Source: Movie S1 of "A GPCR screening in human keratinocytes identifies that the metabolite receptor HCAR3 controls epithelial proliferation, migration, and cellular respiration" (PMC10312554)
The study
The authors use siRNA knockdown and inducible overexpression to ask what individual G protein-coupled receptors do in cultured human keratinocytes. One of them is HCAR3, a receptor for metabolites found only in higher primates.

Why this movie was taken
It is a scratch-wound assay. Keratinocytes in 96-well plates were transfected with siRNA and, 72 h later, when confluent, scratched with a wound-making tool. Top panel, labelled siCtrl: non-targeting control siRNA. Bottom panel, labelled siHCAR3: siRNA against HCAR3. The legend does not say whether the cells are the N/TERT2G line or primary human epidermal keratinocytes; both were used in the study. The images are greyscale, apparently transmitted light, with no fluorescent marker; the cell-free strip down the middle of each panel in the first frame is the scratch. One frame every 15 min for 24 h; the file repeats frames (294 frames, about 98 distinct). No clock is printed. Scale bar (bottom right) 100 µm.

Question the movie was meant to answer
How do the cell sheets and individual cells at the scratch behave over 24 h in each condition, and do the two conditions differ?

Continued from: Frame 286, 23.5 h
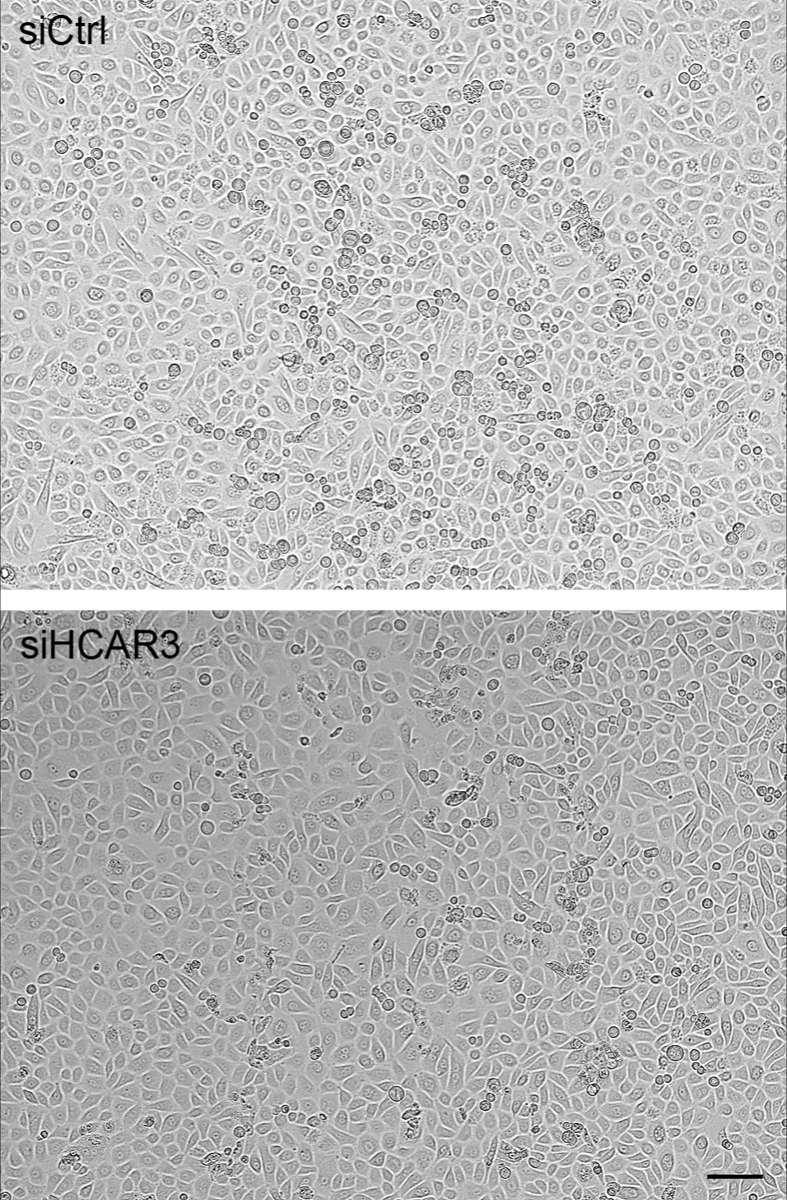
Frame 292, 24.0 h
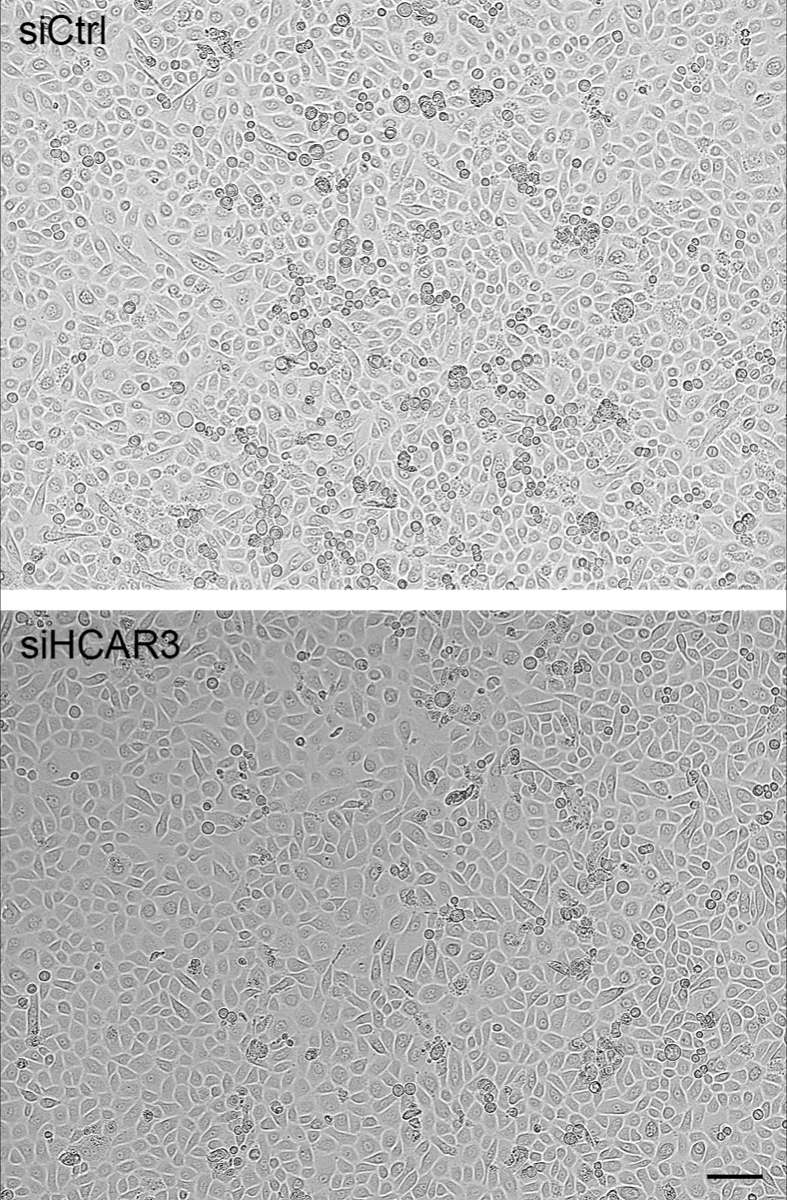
Control keratinocytes end the day as a covered layer that still gains and probably loses cells. In the former gap, one large round cell stays single at 23.5-23.8 h and gives way to several smaller touching cells by 24.0 h, probably including its daughters. The tight pair I called newly separated daughters now lies against a compact, granular clump, with at least one smooth round cell beside it. A granular clump was already there beside the parent at 22.3 h, so whether the daughters survive cannot be read. The surrounding layer still moves at about 25 µm/h.

After HCAR3 knockdown, cells hold their places at about 7-10 µm/h. The large round cell with a line across it stays single at 23.8 h and is a touching pair by 24.0 h, a clear division within the former gap. The pale space near one end is now almost entirely occupied.

Across the 24 h, control cells dispersed and bridged by about 10 h, then kept streaming; knockdown cells stayed cohesive and slow and needed about 10 h longer for the same cover. HCAR3 therefore probably supports early release and migration, although edge damage, well variation and siRNA off-target effects remain possible.

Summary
Scratching frees edge keratinocytes from neighbours that normally hold them through cadherin junctions and desmosomes. In other epithelia, damage signals and EGF-receptor activity then drive lamellipodia and integrin-based crawling. Control cells stepped out by 0.5-1.1 h, many as single cells with crescent-shaped lamellae, and cells further back also loosened. They intermingled across the roughly 700 µm gap by about 7.3-7.8 h and filled the last openings by about 10.2 h. Closure did not stop them: both flanks kept flowing inward until about 17 h and drifted together along the wound at 15-30 µm/h, then from about 20 h eased away from the midline, while cells rounded and divided. Migration supplied most of the cover.

After HCAR3 knockdown, the sheets started later, released fewer cells and kept tighter packing, although their gap was slightly narrower. Fronts advanced at about 25 µm/h per side until 5.7 h and then at about 15, so an opening about 140 µm wide at its core remained at 10.9 h. They met patchily from about 13 h, spreading cells covered most pockets by about 19 h, and the last pale space near one end filled mostly between 23.0 and 24.0 h. The layer stayed quiet, moving at about 7-10 µm/h late on, yet its cells divided, one clearly between 22.5 and 24.0 h.

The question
The two conditions differ clearly in this movie. Control cells dispersed, crawled out individually and bridged by about 10 h; siHCAR3 cells advanced more cohesively and needed about 10 h longer for the same cover (8.9 h against 19.1 h). The 3.2 h, 5.7 h and 10.9 h frames show this best, and 17.8 h shows remaining pockets. Knockdown cells could still cross bare substrate, so this is a delay rather than an inability to close.

The deficit is clearest in the sheet. Cells behind the front moved at 10-25 µm/h after knockdown against about 35-45 in control, whereas the few knockdown cells that broke free crawled at about 40 µm/h at 4-8 h, close to free control cells, and slowed after about 9 h. Reduced release and supply therefore probably matter more than a general inability to crawl, but few free cells could be followed. The causal question is answered only partly: one field per condition cannot exclude edge damage, well variation or siRNA off-target effects, and knockdown is not visible.

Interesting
1. Control accumulates small rounded cells, about three times as many as siHCAR3 by 20.8 h, concentrated around the former gap where both flanks had converged. Most do not respread. Crowding makes live cells extrude in other epithelia (PMC12571905), so overpacking is a likely cause, though death or weak attachment would look similar. Caspase and membrane-integrity dyes with tracking, at matched density, would separate these.

2. The covered control layer streams collectively along the wound, both flanks toward the same end, whereas the knockdown layer barely moves and its remnants stay in two bands near the old edges. Debris fixed to the plate stays put in both, so this is not stage drift. Why control keeps flowing at high density is unknown; traction-force microscopy and a wider field would show whether HCAR3 sustains sheet motility or the flow is specific to that well.

3. Control cells far from the edge also spread apart by 3.2 h, while knockdown sheets stay packed, so HCAR3 may help relay loosening into the sheet. In the companion movie, cells induced to express HCAR3 also crawl out as scattered single cells and stay loose to the end, though that sheet was sparser, so this remains a guess. Tracking motility by distance from the edge, imaging E-cadherin and ERK activity, and rescuing with siRNA-resistant HCAR3, with or without pertussis toxin, would test it.

